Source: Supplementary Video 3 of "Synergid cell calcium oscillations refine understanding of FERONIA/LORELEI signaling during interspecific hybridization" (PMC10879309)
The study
The authors image calcium in synergid cells, the two cells flanking the egg in the plant ovule, as a pollen tube arrives. They compare pollen from the same species, other species or a myb mutant on normal and mutant Arabidopsis thaliana females.

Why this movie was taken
It is a same-species cross in which the female is a fer mutant, lacking function of the synergid receptor-like kinase FERONIA, and the pollen is wild type. Synergids express the FRET calcium sensor Yellow Cameleon 3.6 (MYB98:YC3.60; YFP/CFP ratio rises with calcium). Pollen tubes carry LAT52:dsRED (red). Single panel, with the cross printed at lower left. The patchy coloured signal near the centre is probably the synergid calcium ratio; the colour scale is not given. Live-dissected pistil, confocal microscopy. The methods give one image every 10 s, from before pollen tube contact to 1 h after; the movie has 361 frames. No clock or scale bar is printed.

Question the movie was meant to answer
What, if anything, happens to synergid calcium, and to the pollen tube and synergids, around pollen tube arrival in a fer mutant ovule?

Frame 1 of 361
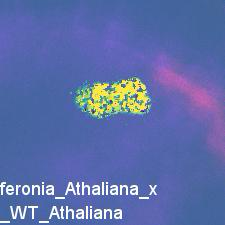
The two synergids sit beside the egg at the micropylar end of the ovule, where they attract the pollen tube and then receive it. In wild-type Arabidopsis, they secrete LURE peptides that guide the tube in. FERONIA, concentrated at their filiform apparatus with its partner LORELEI, helps them sense its arrival. Earlier work shows that synergid calcium then oscillates, the tube stops and bursts to release its sperm, and the receptive synergid degenerates. Without FERONIA, tubes are still attracted but typically keep growing inside the ovule without bursting. This cross removes the receptor from the female only, so it tests whether synergids can still raise a calcium response to a normal tube.

At this point the tube is close but has not visibly made contact. Its dsRED-filled cytoplasm ends in a blurred tip, probably partly out of focus, a short gap from one end of the synergid pair, presumably the micropylar end. The synergids appear intact, with YC3.60 signal throughout their joined outline, although the border between the two cells is not resolved. The speckled ratio is probably mostly pixel noise, so it gives neither a calcium concentration nor a subcellular pattern. This frame serves as the pre-contact baseline.

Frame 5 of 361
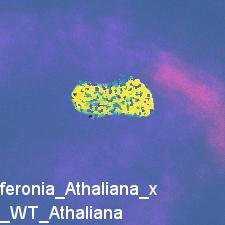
The synergids show no clear calcium response over these 40 s, and the pollen tube has not visibly reached them. The YC3.60 ratio rearranges from one image to the next: the end of the pair farthest from the tube, presumably chalazal, reads low, then fills in by the latest frame. The tube-facing end also dips and recovers. These swings last only one or two images and no wave crosses the cells, so they are best read as noise or slight focus shifts; faint local calcium flicker cannot be excluded.

The tube's dsRED-filled tip stays about where it was, still separated from the synergids. A pollen tube can grow a few micrometres per minute, so it is probably advancing slowly or out of the focal plane. The dsRED remains confined to the tube, with no sign of bursting. This stretch extends the baseline and does not yet test what losing FERONIA does.

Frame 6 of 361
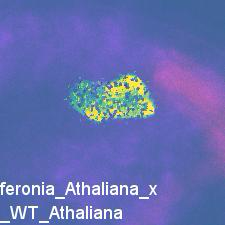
The synergids probably have not changed their calcium in these 10 s; the confocal plane now seems to cut through a different level of the pair. The YC3.60 ratio falls across the presumed chalazal half and the middle, and stays high mainly in patches along the tube-facing end and one flank. The outline of the pair changes at the same time, and the pollen tube becomes broader and more blurred. A real calcium drop would not be expected to reshape the cells and defocus the tube together, whereas a small focus shift or ovule movement would do both. It also resembles the earlier brief dip at that end, so a true local fall in calcium is possible but unsupported unless it persists.

The tube tip still lies just short of the synergids, with its dsRED contained. Reception has not visibly begun, so the effect of losing FERONIA remains untested.

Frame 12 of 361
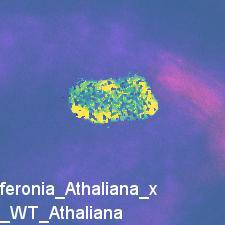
The synergids still show no calcium response over this minute, but they have settled at a lower YC3.60 ratio than at the start. The presumed chalazal half regains part of its reading within 10 s, then fluctuates below its first values. Across the whole pair, readings near the top of the scale fall from about a quarter of the area to well under a tenth. The outline is also about a quarter larger than in the first images and the tube stays broader, and neither change reverses. A lasting step in cell outline, ratio and tube blur together is best read as a new focal level, not as a calcium fall.

High ratios keep returning along one flank and at the tube-facing corner, while the interior stays mostly lower. This could reflect slightly higher calcium near the micropylar end, but edge pixels with little sensor signal can give falsely high ratios, and the patches neither spread nor build into a wave.

The pollen tube tip has not visibly advanced, and it keeps its dsRED. It may be growing slowly or in another plane. Without visible contact, the synergids' quiet cannot yet be attributed to the loss of FERONIA.

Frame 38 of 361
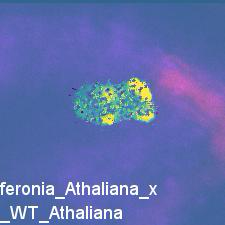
The synergids show one brief, broad YC3.60 rise about four minutes into the movie, but no sustained calcium response. At the tube-facing end the ratio climbs over about 20 s until high readings cover that end and patches of one flank, then drops within 10 s. Smaller rises come and go at the same end, and it is high again in the latest image. This is where a micropylar calcium response would be expected to start. The outline of the pair, the tube and the surrounding tissue hardly change during the broad rise, so a focus shift explains it poorly. A local calcium transient is possible, although the weak, noisy ratio leaves artefact open, and no wave travels across the cells.

The pollen tube's visible tip has hardly moved. At a few micrometres per minute, in-plane growth should have closed the gap, so the tube has probably slowed or is growing out of the focal plane. Its dsRED remains contained, and contact is still not visible, so the effect of losing FERONIA cannot be judged.

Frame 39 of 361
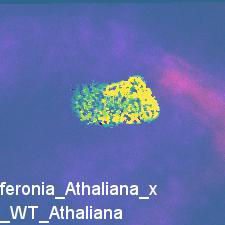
The synergids may again be raising calcium at their tube-facing, presumably micropylar, end. In 10 s the high YC3.60 ratio goes from separate patches to a nearly continuous zone across that end and along both flanks, over roughly half of the pair, while the chalazal end stays lower. The rise reaches the same level at that end as the one about two minutes earlier and extends slightly farther into the middle. This fits calcium entering or being released near the filiform apparatus. The sensor outline fills out by about a tenth, but the tube and surrounding tissue do not shift, so a focus change alone explains it poorly. It must persist or recur regularly to count as a response.

The pollen tube has not visibly advanced or burst, and a gap to its dsRED remains, although contact in another plane is possible. Earlier work found synergid calcium signalling impaired in *fer* mutants. If real, this rise would suggest some calcium signalling can start without FERONIA, but not that the tube triggered it.

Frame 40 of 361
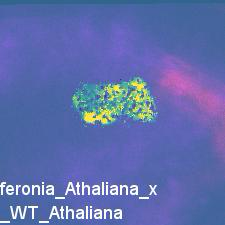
The synergids did not sustain the rise seen 10 s ago. The YC3.60 ratio along the tube-facing end and adjoining flank breaks up from a nearly continuous high zone into scattered patches, and that end returns to about its level before the rise. A compact high patch now lies along the opposite flank, nearer the presumed chalazal end, but the tissue between does not brighten in sequence, so it does not look like the front of a travelling wave.

YC3.60 can follow a calcium fall within 10 s, so a brief local transient is possible. The outline of the pair also shrinks back to its size of 20 s ago, which could come from movement or simply from dimmer edges as the ratio falls. The tube and the surrounding tissue stay in place, so a whole-field focus shift is not clearly favoured. Weak-signal pixels still make the ratio unreliable.

The pollen tube has neither visibly advanced nor released its dsRED, and contact is still not visible. The effect of losing FERONIA on reception therefore remains untested.

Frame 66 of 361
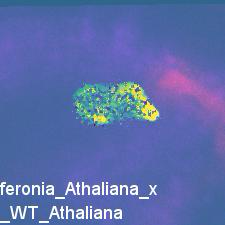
The synergids make several short, weak YC3.60 rises at their tube-facing, presumably micropylar, end, against a slowly falling ratio. The corner or adjoining edge brightens at about 7.5, 8 and 9.5 minutes, each time for only one or two images. The pair then reads almost uniformly low for about a minute. In the latest 10 s, a compact high zone appears along the tube-facing edge, strongest at its tapered corner. The interior stays low, apart from a small patch on one flank, so no wave is seen crossing the cells.

The tapered corner was already present when its ratio was low, so a change in outline does not explain this rise easily. Unreliable edge pixels remain possible. If real, it would be calcium rising near the filiform apparatus without FERONIA. Over the interval the sensor-bearing area shrinks by about a tenth while the baseline ratio sinks, which suggests bleaching or slow drift more than a response to the tube.

The pollen tube's tip keeps about the same distance from the synergids after nearly 11 minutes, while the tube behind it dims, suggesting a pause or movement through the focal plane. Its dsRED shows no release, and contact is still not visible, so the tube cannot be named as the trigger.

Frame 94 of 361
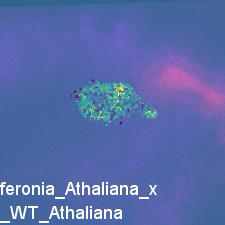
The synergids repeat the rise at their tube-facing, presumably micropylar, end for about two minutes, then return to a low ratio. Within 20 s the high YC3.60 zone extends from the tapered corner along the whole tube-facing edge and adjoining flank. It breaks up, returns twice about 100 s and 120 s after the first peak, and drops within 10 s. The corner brightens once more about three minutes after its first peak, alone and more weakly.

These are irregular, local rises rather than a steady oscillation, and none crosses the cells as a wave. Tube and tissue do not jump with them, so brief calcium transients near the filiform apparatus are possible, but the signal is weak and still falling. The corner now looks detached from the main body, most likely because the narrow neck between them has left the focal plane or become too dim; nothing indicates synergid rupture.

The pollen tube appears to begin a slow approach: its dsRED tip rounds up and its diffuse front creeps toward the synergids, while the tube behind it dims. The dsRED remains contained and contact is not yet clear, so the synergids' behaviour still cannot be attributed to the loss of FERONIA.

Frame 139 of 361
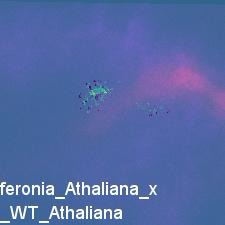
The pollen tube has now reached the synergids and appears to be growing past them, as expected without FERONIA. Its dsRED first broadens toward the tube-facing end, crosses between the pair's main body and tapered corner at about 20 minutes, and by the last minutes forms a faint, curved band reaching chalazally beside the body. The front advances steadily over several minutes and the tube behind stays bright, which fits a growing, partly out-of-focus tube better than a burst, though leakage cannot be excluded.

The synergids lose most of their remaining YC3.60 signal as the tube passes: the corner and neck fade within about a minute, then the body shrinks by more than half over the next 100 s. Sensor area had already fallen by about a third, so bleaching or drift adds to this sharper loss. Cell collapse with loss of the sensor could explain it, as could the tube pushing them out of focus. The tapered corner flashes high at about 15.5, 16 and 18.5 minutes, the last just before it fades, and the body's tube-facing edge follows briefly. These local rises could be calcium near the filiform apparatus, but no wave or regular oscillation follows.

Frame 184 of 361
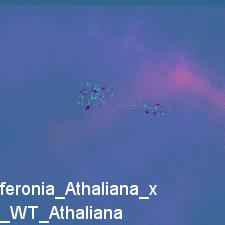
The pollen tube keeps growing past the synergids rather than bursting, the overgrowth expected when the female lacks FERONIA. Its faint dsRED band lengthens by nearly the width of the synergid body toward the presumed chalazal end, about two-thirds of it in the first two to three minutes, then slows to almost nothing. The band stays narrow and joined to the brighter tube behind it. A burst should release dsRED suddenly and empty the tube, and neither is seen.

The synergids keep two weak YC3.60 remnants on either side of the band. Both roughly double in area together within about 20 s, near 25 minutes, then thin again, so the earlier loss was not a simple one-way collapse; displacement or movement through the focal plane now seems likelier, though slow degeneration remains possible. The body flares in one image early on. The tapered corner brightens compactly twice, a minute later and again near 29 minutes, each time for one image. With no signal bridging the remnants, these isolated flashes are not evidence of a wave and probably reflect weak signal. Sustained calcium oscillation is still absent, consistent with failed reception, but small transients could be hidden.

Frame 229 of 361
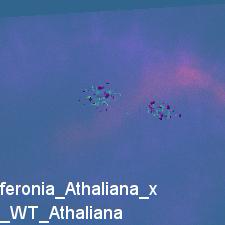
The pollen tube has probably stopped advancing through this plane without bursting. Over 7.5 minutes its dsRED band follows the same curved path between the two synergid remnants, and its faint front gains no measurable length. The tube behind it stays bright, with no sudden release or emptying. Growth may have paused, or continued coiling out of focus, as tubes often do in *fer* ovules.

Both synergid remnants still carry YC3.60 signal about 18 minutes after the tube arrived. Both thin until about 35 minutes, then refill together within 10-20 s as the whole field jumps and the tube brightens slightly, and later thin again. That joint step is a focus or position change, which further weakens collapse as the cause of the earlier loss. The body's ratio rises briefly just after the jump but reaches only mid-scale, far below its early readings, and nothing spreads or repeats regularly. Small calcium changes remain possible, but sustained signalling, tube burst and clear synergid degeneration are all still absent, consistent with failed reception without FERONIA.

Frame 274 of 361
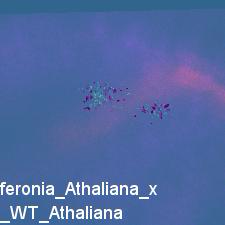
The pollen tube still has not burst about 25 minutes after reaching the synergids, so reception continues to look failed without FERONIA. Its dsRED band keeps the same curved path between the two remnants, with no clear gain at the front, and the tube behind it stays bright. Growth has probably paused or continues out of focus.

Both synergid remnants regain YC3.60 area in one step of about 10 s, just before 41 minutes, and then hold it. The whole field jumps at that moment and the dsRED band brightens too, so a better focal level explains the gain, not a recovery of the cells. It does show that sensor-holding cell contents persist, which argues against early complete collapse, though it cannot prove the cells are intact.

The tapered corner shows one compact spot early on, gone within about 20 s. Its ratio reaches only mid-scale, it does not spread to the body and it does not clearly repeat. Most other pixels lie near the low end of the scale and rearrange without any front, as expected from weak signal. Sustained calcium oscillation is still not seen.

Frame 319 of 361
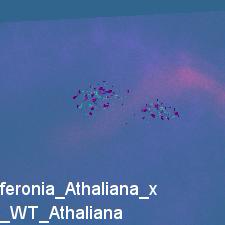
The system changed little over these 7.5 minutes. About half an hour after reaching the synergids, the pollen tube still has not burst, so reception continues to look failed without FERONIA. Its dsRED band keeps its curved path between the two remnants and gains no length, while fading slightly. The tube behind it stays visible, without sudden emptying, so bleaching or a small focus shift explains the fading better than discharge.

Both synergid remnants persist. The body's YC3.60 area fills out within about 2.5 minutes, stays fuller for several minutes, then loosens again; the tapered corner remains throughout. This repeats the earlier refilling and suggests that the cells still hold sensor, although slow degeneration cannot be ruled out. Extreme ratios are scattered through both remnants and rearrange without a front, a shared rise or a regular rhythm. They are probably noise from weak signal, so this stretch adds no evidence of calcium oscillation, though small transients could be hidden.

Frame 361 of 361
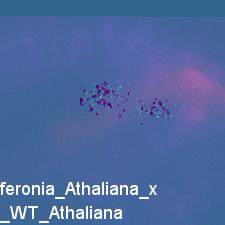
The pollen tube ends the hour without a visible burst, at least 37 minutes after reaching the synergids. Its dsRED band still runs between the two remnants with no clear gain at its faint chalazal front. In the last two to three minutes, however, the dsRED outside the tapered corner broadens and a diffuse lobe appears beside it, still brightening at the end. The tube may be coiling near the micropyle, or a second tube may be arriving, since *fer* ovules often attract several. Focus shift or slow leakage could also explain it. The bright tube has not emptied, which argues against discharge.

Both synergid remnants keep YC3.60, so sensor-holding cytoplasm persists, though slow degeneration remains possible. Their ratio lies near the bottom of the scale, and the speckle rearranges without a front, a shared rise or a rhythm.

Overall, no regular calcium oscillation accompanied tube arrival. In the wild-type cross filmed for the same study, transients recur about every 100 s early in the recording, and calcium then floods both synergids as the tube empties within about 10 s. The contrast is consistent with reception failing without FERONIA, but the weak signal could hide small transients, and one ovule of each kind cannot establish the cause.

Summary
Synergids attract the pollen tube and, in wild type, receive it. In earlier work, synergid calcium oscillated from the micropylar pole when the tube arrived and peaked at tube rupture (PMC6358865), and FERONIA acted in this reception step. Here the female lacks FERONIA.

For about 15 minutes, the tube's tip lay just short of the synergids, its diffuse front creeping closer in the second half of that time. The pair's YC3.60 ratio began high, stepped down at about 50 s with a change of focus, and then fell steadily through the hour, from about 70% to 25% of the display scale. Brief rises at the tube-facing, presumably micropylar, end at about 4, 6, 11 and 13 minutes, and corner flashes at 15.5-18.5 minutes, were irregular and did not cross the cells.

The tube crossed between the body and the tapered corner at about 20 minutes and extended past the synergids as a faint dsRED band, while most of the remaining YC3.60 signal disappeared within about three minutes. The band gained most of its length by 25 minutes and almost none after 30. Two weak sensor remnants persisted; their joint refilling at 35 and 41 minutes coincided with jumps of the whole field. No burst was visible by 60 minutes, although dsRED broadened near the presumed micropyle in the last few minutes.

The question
The movie answers this largely, for one ovule. No regular oscillation or travelling calcium wave was seen around tube arrival (frames 94–139) or afterward. The same study's wild-type cross (Supplementary Video 1) shows what was missing: transients at the tube-facing end about every 100 s in the first half of the recording, then calcium flooding both synergids for about 30 s, tube emptying within about 10 s, and a halved synergid outline. Here the tube overgrows the synergids without bursting (frames 116–190), and its dsRED persists to frame 361, consistent with failed reception. The brief local rises (frames 26, 39, 66–78, 95–112) could be calcium or weak-signal artefact; focus alone explains the broader early ones poorly. Synergid signal drops sharply at arrival but persists as remnants, so neither cell survival nor degeneration is established. The weak late signal could hide small transients, and single ovules cannot show that loss of FERONIA caused the outcome.

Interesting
1. The tube-facing end made short, irregular ratio rises before and during tube arrival (frames 26, 39, 66–78, 95–112). They lie where wild-type transients start but lack their rhythm. They could be residual FERONIA-independent calcium activity, or noise. Confidence is low. Separate CFP and YFP traces, with and without a tube, in several ovules, would test it.

2. The baseline ratio fell steadily from the start, well before the tube arrived. A *lorelei* female in the same study (Supplementary Video 2) shows almost the same decline while keeping its synergid outline. Bleaching of the sensor is likelier than falling calcium, so late low ratios should not be read as calcium loss. I am confident of the decline, moderately of its cause. Imaging synergids without a tube at lower light would test it.

3. YC3.60 signal split into two remnants as the tube passed between them (frames 112–126), and a diffuse dsRED lobe appeared outside the corner at the end (frames 345–361). The tube may have displaced, compressed or damaged the synergids; the lobe could be coiling, a second tube or slow leakage. Both changes are clear, but their causes are not. Longer z-stack imaging with a membrane marker, a viability dye and pollen of two colours would distinguish these.

